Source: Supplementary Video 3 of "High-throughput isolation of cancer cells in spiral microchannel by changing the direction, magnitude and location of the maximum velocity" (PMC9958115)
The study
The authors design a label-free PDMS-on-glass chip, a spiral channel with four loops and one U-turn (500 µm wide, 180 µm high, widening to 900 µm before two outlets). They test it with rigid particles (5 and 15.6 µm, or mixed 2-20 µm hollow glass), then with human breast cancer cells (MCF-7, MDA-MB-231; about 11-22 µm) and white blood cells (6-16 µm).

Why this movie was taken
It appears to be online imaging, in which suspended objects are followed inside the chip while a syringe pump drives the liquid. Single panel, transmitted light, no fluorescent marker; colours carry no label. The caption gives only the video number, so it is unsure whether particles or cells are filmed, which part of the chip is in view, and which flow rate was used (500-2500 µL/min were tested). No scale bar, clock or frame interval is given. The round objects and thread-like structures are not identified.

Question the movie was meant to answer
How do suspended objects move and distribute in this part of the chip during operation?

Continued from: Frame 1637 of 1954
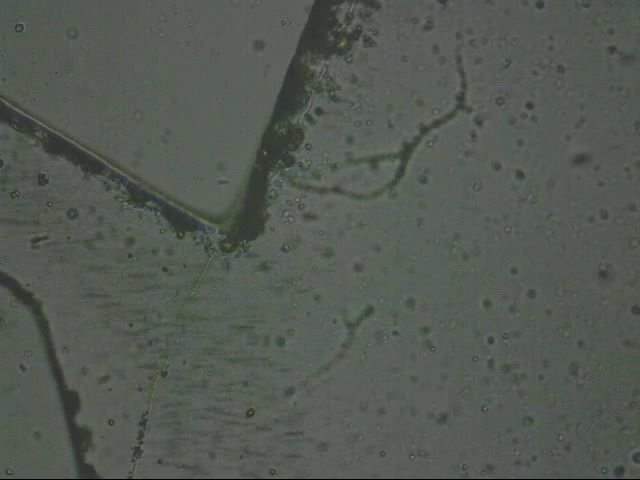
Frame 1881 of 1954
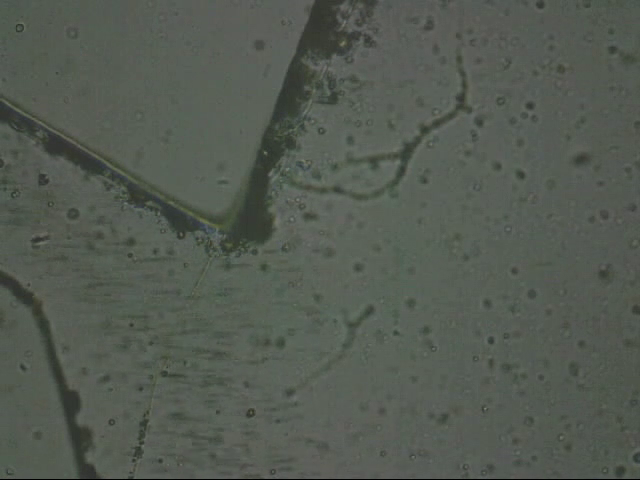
The wall of the formerly netted branch loses its longest-held body. The large round body of the older deposit, in place since the first frame, is joined by the smaller dark body that slides up from the branched thread's end, and soon afterwards both are gone together. The newcomer probably added drag or broke the contact. At the same moment the dark body farther along jumps a short way deeper and sticks again beside the pale strand, perhaps knocked on by the departing pair. Even the firmest wall adhesion here was therefore reversible.

The wedge tip enters another capture cycle. Just after that loss, dark material swells into a lobe on the same side of the tip, is trimmed back, then regrows into the smoother, rounded lobe now present. The lost bodies are unlikely to have fed it, since the tip lies upstream of them. The bright-centred body stays uncovered beside it, among small round bodies, so the new load lands next to the firm base instead of burying it.

The branched thread holds. Bodies still pass in a band along the clearer branch's wall, about six large-body widths across, so this turnover does not visibly redirect them.

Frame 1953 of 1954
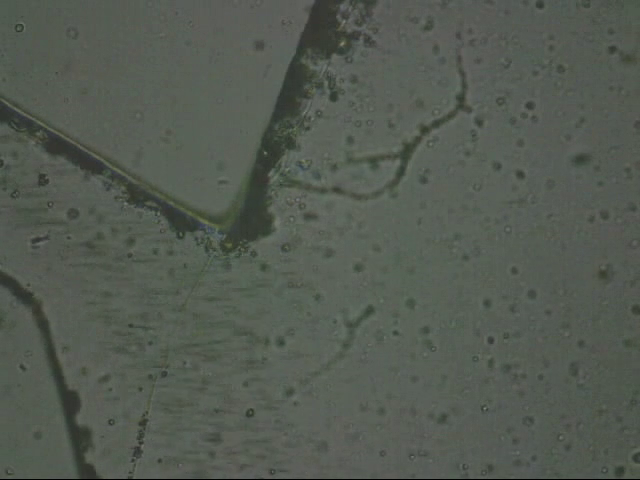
The fork ends the movie in balance between capture and shedding: the wedge tip keeps its load while only its edge is reworked. On the side facing the formerly netted branch, the rounded lobe becomes pointed, briefly trails a thin spike into the liquid, loses it and ends more angular. Loose material probably sticks there and is soon pulled off by drag, while the bright-centred body and the small round bodies around it hold. Deeper along that wall, the dark round body beside the pale strand stays where it lodged earlier; passing bodies had only blurred it for a moment.

The beaded thread and its isolated bead hold as the stream passes. The pale filament shows again between the tip and the beads, with passing bodies intermittently obscuring it, so it probably runs on from the tip.

Streaks fill a band along the wall of the clearer branch, under a quarter of the visible channel width, and almost none appear elsewhere. The visible bodies therefore leave largely by one outlet in a partly focused stream, but their identity and any sorting by size remain unproven.

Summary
Flow carries suspended bodies to a fork, probably the spiral's outlet, where drag competes with adhesion to threads, walls and other bodies. At frame 1, threads across both branches hold many large, rough round bodies, and up to about frame 69 slow flow brings round, sharp singles and clumps. From about frame 73 to 130 the flow speeds up, shown by growing distortion of every moving body, and then levels off. During this rise a thread is swept aside (frame 85), loads are shed (frame 89) and the net's three-body knot comes apart (frame 101). Between frames 189 and 193 a linked part of the net vanishes with its cargo, probably because a shared foothold failed.

The stream then narrows. Bodies span the visible channel at frames 85-101, crowd toward the wall of the clearer branch by frame 273, and form a band about seven large-body widths across from frame 905 to the end. Meanwhile the wedge tip repeatedly gathers loose material and sheds it, and weakly held bodies slide along the wall of the other branch before they are lost. The smooth body held in the open channel creeps the same way and lets go between frames 1441 and 1445. The branched thread stays attached from first frame to last.

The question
The movie answers the question partly. In slow flow bodies cross broadly, and none is seen moving inside the netted branch. In faster flow they use both branches at first (frames 137-273), then keep to one band off one wall and leave mainly by one outlet. That band is what inertial focusing would produce, but it is several bodies wide, and sorting by size is not shown. Fast bodies are flattened across their path, probably by row-by-row readout, while staying about two-thirds as wide as slow round singles or wider, so thin streaks need not be small bodies. Fast or out-of-focus bodies may go unseen. Without identity, scale, frame interval or flow rate, the movie cannot give speeds, separation efficiency or a test of cancer cell sorting.

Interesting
1. The narrowing follows the rise in flow and outlasts the net's loss and the tip's turnover, so its cause probably lies upstream. The narrowing is well supported; lift and Dean drag as its cause are my inference, and a changing supply remains possible. Which wall it marks is not shown, and in one spiral study the focusing position moved from the inner to the outer wall as flow rose (PMC5345076). Stepped flow rates with beads of two known sizes, filmed with a global shutter, would test this.

2. Wedge deposits regrow and shed over a more persistent base (frames 349-357, 769-781, 1309-1313, 1529-1537). Turnover is well supported; weak contact between bodies over stronger wall adhesion is my inference. Some shed bodies slide or lodge again downstream, as at frames 1301-1325. If cells are involved, this could lose or clump them before collection. Coated walls, and beads compared with live cells, would separate drag from cell adhesion.

3. The smooth body creeps about one diameter from frame 249 to 1401, slides half a diameter more by 1441, then detaches without shrinking. Its contact probably slipped under drag. It could be a bead, a bubble or a cell; membrane and nuclear dyes and degassed liquid would help distinguish these.

4. The branched thread could be a fungal hypha, but no growth is evident and aggregated fibres remain possible. Confidence is low. Chitin staining, culture and a run with filtered liquid would test this.

